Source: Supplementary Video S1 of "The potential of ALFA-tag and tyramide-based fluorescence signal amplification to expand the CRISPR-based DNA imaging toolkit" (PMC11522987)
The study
The authors develop CRISPR-based DNA labelling, in which catalytically inactive Cas9 (dCas9) carrying copies of the short ALFA epitope tag is directed by a guide RNA to repetitive DNA. They test it on fixed nuclei and chromosomes and in living plant cells.

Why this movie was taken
It is part of the test of the tagged dCas9 in living cells. Nicotiana benthamiana leaves were transiently transformed by Agrobacterium infiltration with a construct encoding dCas9 fused to three eGFP copies and six ALFA-tags, plus a guide RNA against the telomere repeat, and examined after 48 h. Green is eGFP, so it reports where the dCas9 fusion protein is. Single panel, an interphase leaf-cell nucleus, confocal microscope; Z-stacks were recorded every 30 s for about 15 min (the printed clock is in whole minutes). How the stacks were projected is not stated. Scale bar 5 µm.

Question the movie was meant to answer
How is the dCas9 fusion protein distributed in a living leaf nucleus when the telomere guide RNA is present, and does this change over time?

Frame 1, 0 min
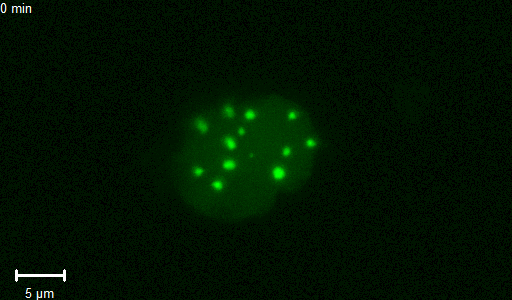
In this leaf-cell nucleus, the dCas9 fusion is concentrated at about a dozen discrete sites, with a weaker pool throughout the nucleoplasm. Catalytically inactive Cas9 loaded with guide RNA searches DNA by brief collisions and stays where the guide pairs with its target, without cutting. Plant telomeres are long arrays of TTTAGGG, so many complexes can bind side by side, and three eGFPs per protein make each array visible. The roughly 14 µm nucleus holds nearly all the detectable fusion, which fits nuclear import; the diffuse signal is probably unbound or briefly sampling protein.

The 13 or so foci differ in brightness and size, from one barely visible spot to a large, intense one near the indentation of the nuclear edge. N. benthamiana usually has 38 chromosomes, hence at least 76 ends, so far fewer foci appear than telomeres. Several ends may share a focus, short arrays may fall below detection, and some may lie outside the imaged depth. The foci lie both in the interior and near the edge. Location alone does not prove they are telomeres, since an overexpressed fusion could also aggregate. The time course will test whether these accumulations persist, and whether they move independently or with the whole nucleus.

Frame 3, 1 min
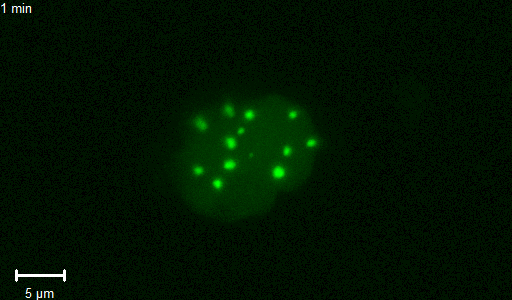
The dCas9 fusion keeps its distribution over this first minute: all 13 foci persist, including the faintest, with no clear change in relative brightness and no merging, splitting or new sites. A freely diffusing nuclear protein would normally cross a nucleus this size within seconds to tens of seconds, so the fusion must be held at these sites, or replaced there as fast as it leaves. Steady brightness cannot tell these two apart.

Most foci also keep their spacing. They shift by about 0.1 µm, largely in the same direction, so much of this is slight movement of the whole nucleus. The exception is the broad accumulation farthest from the indentation, whose centre moves about 0.2 µm as it changes shape, opening its distance from one elongated interior focus by a similar amount. Small shifts of this kind fit DNA-bound complexes, because interphase chromatin is a crowded, tethered polymer whose loci usually jiggle within small territories. Large aggregates trapped in chromatin could be just as still, so one minute of stability supports telomere binding without proving it. The nucleoplasmic pool and the indented nuclear outline are likewise essentially unchanged.

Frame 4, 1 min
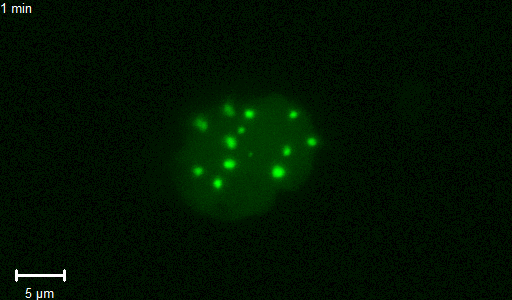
The dCas9 fusion stays at the same 13 sites through this step, probably one 30 s stack since the clock shows only whole minutes. None merges, splits or clearly changes brightness, and most shift by about 0.1 µm or less, with their spacing kept. This adds little beyond the first minute: whatever holds the fusion is still stable and confined, as expected for repeat arrays within interphase chromatin, though immobile aggregates are not excluded.

The two dimmest broad accumulations, near one edge of the nucleus, remain softer than the compact foci, and one now looks slightly two-lobed. That could mean two or more neighbouring telomere arrays jiggling at the resolution limit, which would help explain why there are fewer foci than chromosome ends. However, the lobing is subtle and the site may lie partly out of focus, so it is not evidence of separation unless the lobes persist or move apart.

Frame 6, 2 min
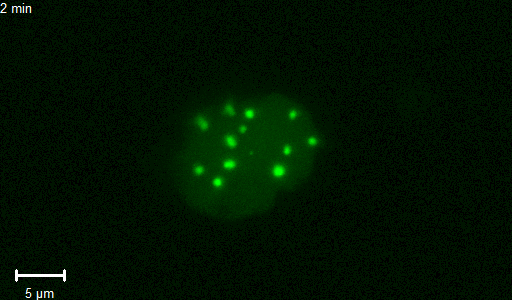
The dCas9 fusion remains bound or retained at the same 13 sites, with no merging, splitting or lasting change in brightness. The nucleus as a whole shifts very slightly, by about 0.1 µm, and most foci move with it, so much of their small displacement is shared. One dim interior focus drifts perhaps 0.15–0.2 µm relative to its two nearest neighbours. That would fit local chromatin motion, but it is close to the measurement limit and needs to continue before it counts as independent movement.

The two lobes of the broad accumulation noted earlier have not moved apart; the site is now simply elongated, so it gives no evidence of separating arrays. Two brighter interior foci also stay elongated, along different axes. Drift or optical blur would tend to stretch all foci alike, so these are more likely truly extended sites, possibly neighbouring telomere arrays, though irregular aggregates could look the same.

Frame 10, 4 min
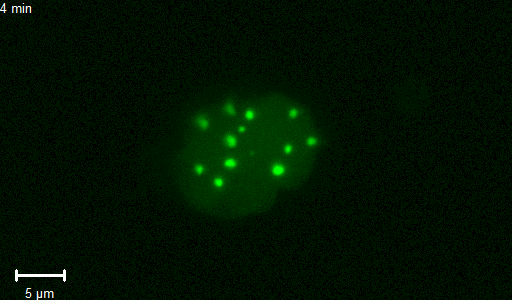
The dCas9 fusion stays at the same 13 sites for another two minutes, but the sites now show small movements relative to one another, as expected of DNA loci jiggling in tethered chromatin. The dim interior focus near two brighter neighbours shifts back and forth by roughly 0.1–0.2 µm from one stack to the next. Its apparent drift, noted earlier, is therefore better read as confined fluctuation than as directed travel. In the half of the nucleus with the large focus, the focus right at the nuclear edge and its nearest inner neighbour come about 0.2 µm closer, in small steps in the same direction. Because their distance from each other changes, drift of the whole nucleus cannot explain it, though a slight tilt could contribute.

The faintest focus has a weaker peak than at 2 min while the bright foci do not, so general bleaching is unlikely. It may have shifted slightly in depth or lost some bound fusion. Confined motion fits telomere binding, but small aggregates caught in chromatin could jiggle similarly.

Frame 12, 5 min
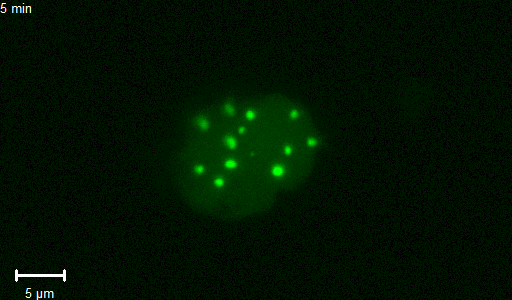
The dCas9 fusion holds all 13 sites through another minute, and the nucleoplasmic pool is unchanged, so there is still no net loading or loss. Many foci shift about 0.1 µm in the same direction, back toward where they began: the nucleus had crept about 0.2 µm over the first four minutes and that creep now reverses. All foci in the half with the large focus take part, while four in the opposite half barely move, so a slight rotation or tilt is probably included.

The faintest focus has not continued to fade and is again a small, distinct spot. The weakening noted at 4 min is therefore better read as fluctuation, from small shifts in depth or imaging noise, than as progressive loss of bound fusion.

One elongated interior focus now has a compact bright end with a dimmer shoulder, where it looked rounder at 4 min. This could be neighbouring telomere arrays shifting relative to each other within one unresolved site. An irregular aggregate turning slightly would look similar, and the lobes have not separated.

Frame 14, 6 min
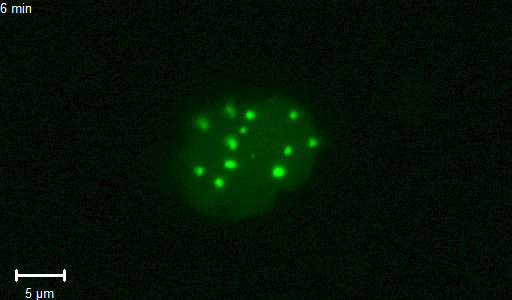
The dCas9 fusion remains concentrated at the same 13 sites, with no exchange of signal between foci large enough to see and no change in the nucleoplasmic pool. Most foci shift by 0.15 µm or less, largely in a shared direction that fits a slight drift or tilt of the nucleus. The faintest focus moves about 0.15–0.2 µm and the dim interior focus also moves, so the distance between them grows by about 0.15 µm in two small steps, while several bright foci barely move. This probably reflects local chromatin motion at both sites.

The elongated interior focus keeps its compact bright end and dimmer shoulder in the same orientation. The asymmetry is therefore unlikely to be momentary noise, and the site probably has lasting internal structure. Neighbouring telomere arrays held together by chromatin would fit, and so would a stable irregular aggregate; the lobes have not separated to decide between them.

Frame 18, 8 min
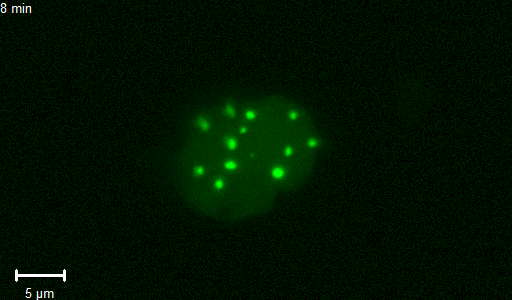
The dCas9 fusion stays at the same 13 sites, with its nucleoplasmic pool unchanged, while individual sites keep making small, local movements. One compact bright focus, the one closest to the end of the nucleus that has no foci, shifts by about 0.15 µm, mostly in one step, and holds its new position. Its nearest neighbour barely moves, so whole-nucleus drift cannot fully explain the change. The dim interior focus makes a larger excursion of about 0.2 µm but mostly returns within a stack. Both patterns fit chromatin loci exploring small tethered territories.

The faintest focus edges back toward that dim focus, so its outward shift by 6 min was probably fluctuation too. The elongated interior focus now has a less distinct shoulder, which weakens the earlier inference of lasting internal structure; a slight turn or depth change could alter it. Persistence and confinement still support stable telomere labelling, without excluding trapped aggregates.

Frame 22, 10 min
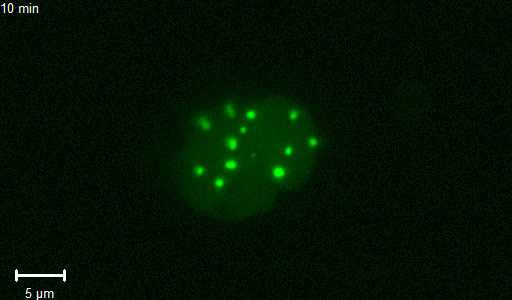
The dCas9 fusion stays concentrated at the same 13 sites, and most of these sites shift together by no more than about 0.1 µm. The last step is mainly a shared shift, which fits slight drift of the nucleus.

The faintest focus is the exception: it jumps roughly 0.25 µm away from the two bright elongated interior foci, toward the large focus, falls most of the way back, then moves partly out again, while its neighbours move far less. Its distance from the dim interior focus changes by only about 0.1 µm, because the jump is mostly sideways to that line. The reversals argue for confined fluctuation over directed transport. A site carrying one or a few short telomere arrays could plausibly jiggle more than a large cluster, though other explanations remain open for a signal this weak.

The elongated interior focus again shows a dimmer shoulder on the same side as before. Its near-loss at 8 min was therefore probably a small turn or depth change, and lasting internal structure is again the better reading. Adjoining telomere arrays or an irregular aggregate would both fit.

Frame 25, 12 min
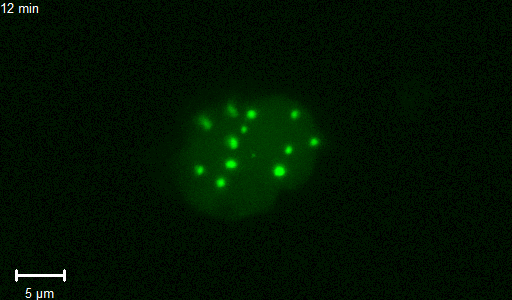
The dCas9 fusion remains at the same 13 sites, with the nucleoplasmic pool unchanged, so there is still no visible loading, loss or merging. Most foci and the nuclear outline shift together by about 0.1 µm, fitting slight drift of the nucleus.

On top of that, two neighbouring compact foci near the edge, across the nucleus from the large focus, move about 0.12 µm farther apart in small steps. Meanwhile one of the two broad accumulations comes about 0.15 µm closer to the compact bright focus beside it. Drift alone would change neither distance, so local chromatin motion is a reasonable reading, though a slight tilt of the nucleus could also contribute.

The faintest focus makes no further large excursion, and its distance from the dim interior focus only wavers by about 0.1 µm. This supports confined fluctuation rather than directed movement. The elongated interior focus keeps its shoulder on the same side throughout, strengthening the case for lasting internal structure, whether clustered telomere arrays or an irregular aggregate.

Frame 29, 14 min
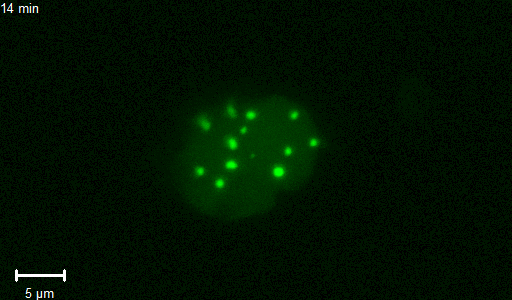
The dCas9 fusion remains at the same 13 sites, against an essentially unchanged nucleoplasmic pool. Most foci shift together by about 0.1 µm, fitting slight drift of the nucleus. The two neighbouring compact foci that had moved apart by 12 min, between the two elongated interior foci and the nearby nuclear edge, come back about 0.15 µm closer, to the spacing they had at the start. A widening that reverses fits confined chromatin motion, although a slight tilt of the nucleus could contribute. The faintest focus makes no new excursion, and the elongated focus keeps its shoulder.

Over 14 minutes, then, the distribution is stable: no site has appeared, vanished, merged or split, and movements between sites stay within a few tenths of a micrometre. This is what long-lived labelling of tethered telomere arrays would look like. Whether individual proteins stay bound or exchange is not visible here, but in an earlier study of dCas9 at telomeres in the same species, bleached foci did not recover significantly over 30 min, so stable binding is the likelier reading (PMC5599988). A no-guide control and an independent telomere marker for this construct would test the aggregate alternative.

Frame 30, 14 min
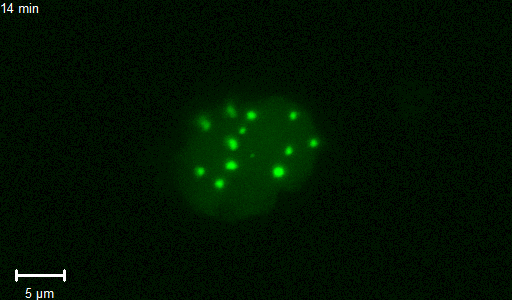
The dCas9 fusion stays at the same 13 sites through what is probably one more 30 s stack, with no focus gained, lost, merged or split and the nucleoplasmic pool unchanged. The nucleus is nearly still this time: the large focus by the indentation and the one at the adjacent nuclear edge hardly move. Against them, the dim interior focus shifts by about 0.1 µm, slightly away from its nearest compact bright neighbour, and two foci in the half of the nucleus with the large focus shift by a similar amount in different directions. Drift would not produce this pattern, which fits local chromatin jiggling.

The two compact foci that came closer again just before stay that close, within the range of spacings they have held all along, so this is fluctuation and not the start of clustering. The fusion therefore ends the recording as it began, stably retained at confined sites, consistent with telomere binding but not proof of it.

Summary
Nuclear-localised dCas9 carrying three eGFPs and a guide RNA should search chromatin and remain where the guide pairs with telomere repeats. Long repeat arrays can hold many copies, making a site brighter than the surrounding pool. At 0 min the fusion already occupied 13 foci of unequal brightness in this leaf-cell nucleus, over a weaker nucleoplasmic signal. The same 13 persisted to 14 min, without visible merging, splitting or lasting loss. Most sites moved a few tenths of a micrometre or less, partly together: the nucleus crept about 0.2 µm over the first five minutes and then largely back. Small spacing changes were superimposed: the faintest focus jumped about 0.25 µm and partly returned around 9 min, and two compact foci moved about 0.1 µm apart by 12 min and closed again by 14 min. These reversals fit confined chromatin motion, though tilt may contribute. The fusion is thus stably retained as a population. This movie cannot show whether individual molecules stay bound, but bleached dCas9 foci at telomeres in this species did not recover significantly over 30 min (PMC5599988).

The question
With the telomere guide present, the fusion is distributed as 13 discrete nuclear foci plus a diffuse nucleoplasmic pool, and this pattern does not substantially change over about 14 minutes. The frames at 0, 2, 6, 10 and 14 min show the same sites in nearly the same arrangement, with only small shifts. The movie answers the distribution and stability question clearly for this one nucleus on this timescale. It only partly supports the interpretation as telomere labelling: persistent, confined foci are expected, but there is no guide-free control or independent telomere marker here, so aggregates remain possible. In earlier work with dCas9 fused to a fluorescent protein, nuclei without the guide showed only weak nonspecific signal and the guided foci matched telomere FISH (PMC5599988), which makes telomeres the likelier reading. One nucleus also cannot show how typical the pattern is.

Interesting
First, 13 foci are far fewer than the at least 76 chromosome ends expected, and fewer than the average of about 22 live signals reported for an earlier dCas9 label in this species, where FISH itself resolved about 35 (PMC5599988). Some foci here are persistently elongated. Several telomeres may cluster, short arrays may escape detection, or depth may be incomplete. Telomere FISH on the same nucleus, with super-resolution imaging, would test these.

Second, one end of the nucleus, beside the indentation, has no visible foci throughout, and its diffuse pool is dimmer than in the middle. Telomere positions could be polarised, or that end could be thinner or partly out of depth. No bright nucleolus-like body stands out either, although directly tagged dCas9 accumulated in the nucleolus in earlier work (PMC7468473). Confidence in any organisation is low. Full 3D maps of many nuclei, with nucleolar and centromere markers, would test it.

Third, these foci are unusually still. No distance between two sites varied by more than about 0.4 µm, and after removing shared motion a typical displacement rose only from about 0.06 µm in 30 s to 0.1 µm in 12 min, as expected for confined motion. Earlier tracking found distances between telomeres changing by up to 2 µm in 30 min (PMC5599988), and in the study's other movie two bright foci moved about 2 µm farther apart in 14 min, perhaps partly because that nucleus turned. This nucleus may have tighter tethering or may simply be less disturbed. Confidence in the stillness is high, in its cause low. Faster 3D tracking in many nuclei with a nuclear-envelope marker would separate these explanations.

